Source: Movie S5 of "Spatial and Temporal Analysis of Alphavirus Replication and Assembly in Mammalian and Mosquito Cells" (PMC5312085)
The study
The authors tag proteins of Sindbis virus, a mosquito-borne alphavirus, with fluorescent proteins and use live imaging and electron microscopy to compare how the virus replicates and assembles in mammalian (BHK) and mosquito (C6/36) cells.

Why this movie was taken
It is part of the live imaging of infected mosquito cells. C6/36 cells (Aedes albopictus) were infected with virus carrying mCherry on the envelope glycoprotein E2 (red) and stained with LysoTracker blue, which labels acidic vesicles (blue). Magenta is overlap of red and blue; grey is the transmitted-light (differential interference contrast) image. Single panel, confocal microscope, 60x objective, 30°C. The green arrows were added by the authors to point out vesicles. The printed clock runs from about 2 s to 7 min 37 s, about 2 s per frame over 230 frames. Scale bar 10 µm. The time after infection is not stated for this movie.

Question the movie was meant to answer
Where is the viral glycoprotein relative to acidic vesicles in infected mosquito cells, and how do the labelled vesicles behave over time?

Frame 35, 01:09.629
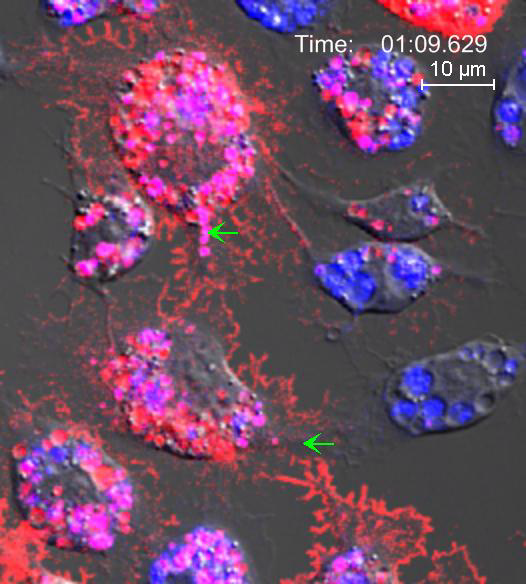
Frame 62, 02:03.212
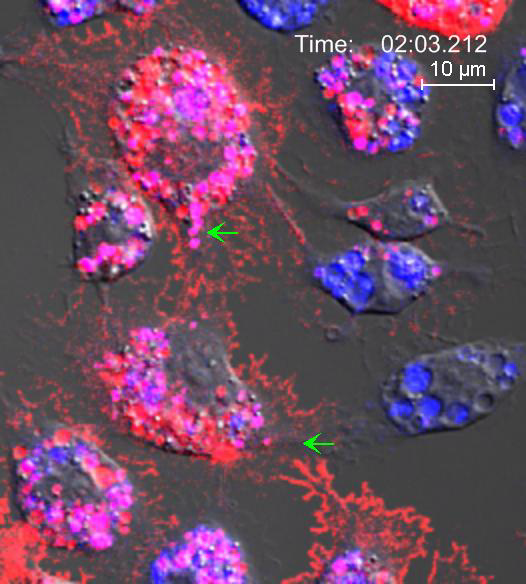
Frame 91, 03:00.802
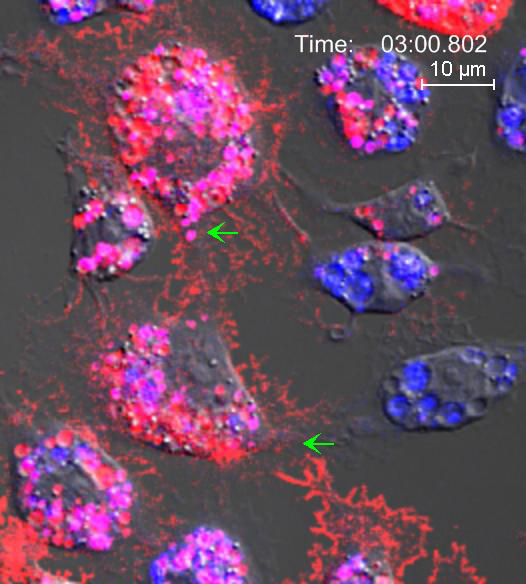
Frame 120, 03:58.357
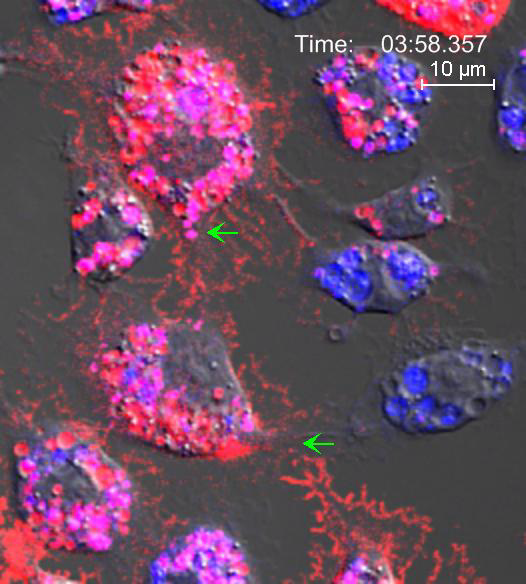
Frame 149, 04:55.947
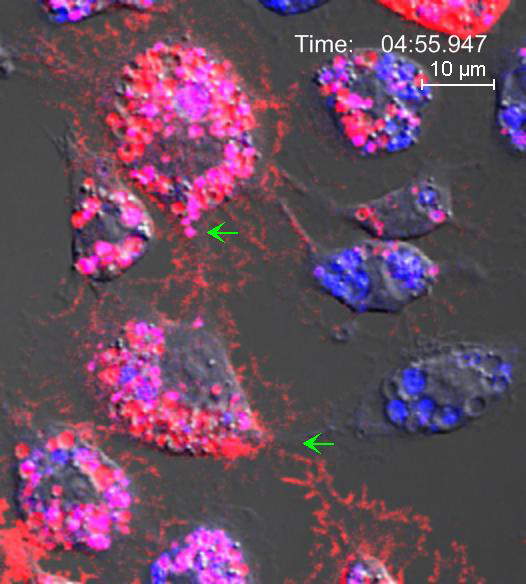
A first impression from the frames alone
A dense, largely non-acidic E2 patch forms at one cell corner, where the inward-moving E2 spot is lost from view. Frames: E2 gathers at a single corner in the first two minutes, with little LysoTracker. The patch persists and later sends out a ragged fringe and fine projections. The small E2 spot from the process is last distinct beside it. The corner faces the process running toward the vacuole-rich cell. Inference: this could be a polarised surface domain for budding or contact, membrane folded by retraction, or a ruffle. Its location, formation within minutes and lack of acidity set it apart from the vesicles filling the same cell.

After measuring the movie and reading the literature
Viral protein sheet forms at one cell corner
In one virus-infected mosquito cell, a smooth area rich in the viral coat protein and poor in acid dye brightens at one edge within about two minutes and then stays; it is probably ordinary protein-coated surface membrane, but its cause was not tested.

The tests that would settle the cause are missing: there is no membrane dye, z-stack, surface-E2 label, actin or capsid marker. What follows is one event in one cell of about 15, and none in 3 other mosquito-cell movies.

The crescent-shaped cell starts with a vesicle-packed lower edge. Within about 20 frames a smooth, red-only area with short radial spikes appears at and beyond that edge. Its signal rises from 92 to about 158, half by frame 20 and 90 % by frame 49, and later settles at 133-147. LysoTracker is low: blue/red about 0.13 against 0.42-0.47 in the rest of the cell. DIC relief in the box more than halves while a vesicle band does not change, so it does not look like resolvable vesicles. The reader's core observation stands, but starts before frame 35.

The link with the small spot does not stand. The spot is acidic, moves inward at about 0.04 um/s and is last tracked near frames 97-105, some 80 s after the patch plateaued. It vanishes where the widening red edge meets it, which overlap would also produce.

Part of the rise may be optical. During frames 1-20 fringes of several cells brighten and body DIC blurs, as if focus moved toward the glass. After that the patch still grows to about frame 55, while four of six fringes are anticorrelated with it, though their falls are small. Fringe loss comes mainly after the plateau, so it is not an obvious supply. Total red in the corner rises only about 15 %, which points to redistribution more than new delivery.

The simplest reading is E2-coated plasma membrane in a local lamella or ruffle. Two other cells carry similar red sheets from the first frame, and Movie S2, Fig 4 and Fig S2 show E2 over spread, spiky margins. Against a clean match, a box over this cell's own fringe gave blue/red 0.51, though it includes edge vesicles. A budding or contact domain is possible but unsupported.

The text read and Fig 7J do not report the patch. Surface E2 patches as candidate budding sites are known, as is E2 in actin foci. What is left as new is the timing of one example, with an ordinary likely cause. A general membrane dye with a z-stack would separate focus, spreading or folding from true E2 enrichment.

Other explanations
1. Pre-existing basal E2 membrane coming into focus, as the whole cause: about 22 %. For: fringe brightening and DIC blur in frames 1-20. Against: further growth to about frame 55; the patch keeps most of its signal while 5 of 6 fringes later fall by a third or more from their frame-24 value (lowR 34 to 13; the left fringe does not fall).
2. Membrane folded by retraction of the fringe, as main cause: about 12 %. For: spot and vesicles move inward; total sector red changes little. Against: the outer-fringe signal is still 72 at frame 78 and reaches 32-35 only after about frame 150, after the plateau. Slow inward flow without net loss is not excluded.
3. Polarised E2/capsid budding or contact domain: about 7 %. For: E2 patches are known budding sites. Against: no budding, capsid or contact is seen; the neighbour's process lies several um away.
4. Packed non-acidic E2 carriers: about 4 %. Against: no vesicle relief in DIC, though carriers below resolution would show none.
The spot as the seed is excluded by order (patch first), n = 1. Bleaching cannot make a rise.

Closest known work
Nearest opened: PMC5850396 (review, passages): E2 accumulates in capsid-dependent plasma-membrane patches that may be budding sites; budding from the mosquito-cell plasma membrane is also known. Same: E2-rich surface patches. Differs: no minute-scale formation in a C6/36 cell in the passages read, and our patch is not shown to be a budding site.
PMC5312085 (source, opened): same movie; E2 on C6/36 plasma membrane and filopodia; patch not mentioned in the text read.
PMC4690852 (passages): states that earlier correlative work found localised E2 surface patches with other structural proteins; mammalian cells.
PMC4816540 (passages): E2 in Rac1/Arp3-dependent actin foci, VEEV and CHIKV, fixed HeLa cells.
PMC5158078 (passages): E2-positive intercellular extensions with stable contacts; no contact is shown here. It also cites early EM of budding at membrane patches.
PMC11796390, PMC8399458: search results only, not opened.
Left as new: only the timing (about 100 s) and persistence of one such area in one C6/36 cell, with low LysoTracker.

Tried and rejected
Spot as source: rejected by order. Fringe loss as supply: timing does not fit, though slow flow is not excluded. Pure focus change: not favoured as whole cause but cannot be dismissed for frames 1-20. Bleaching and drift: do not explain a local rise. Discarded: my first patch box, too low; tracker points after frame 103, which jumped onto the patch. S6 hit checked by eye. Not run for lack of calls: a count of every margin that gains a smooth, low-LysoTracker patch, and a same-settings positive control for the screen. Cannot be run on this file: membrane dye, z-stack, surface E2, actin, capsid.

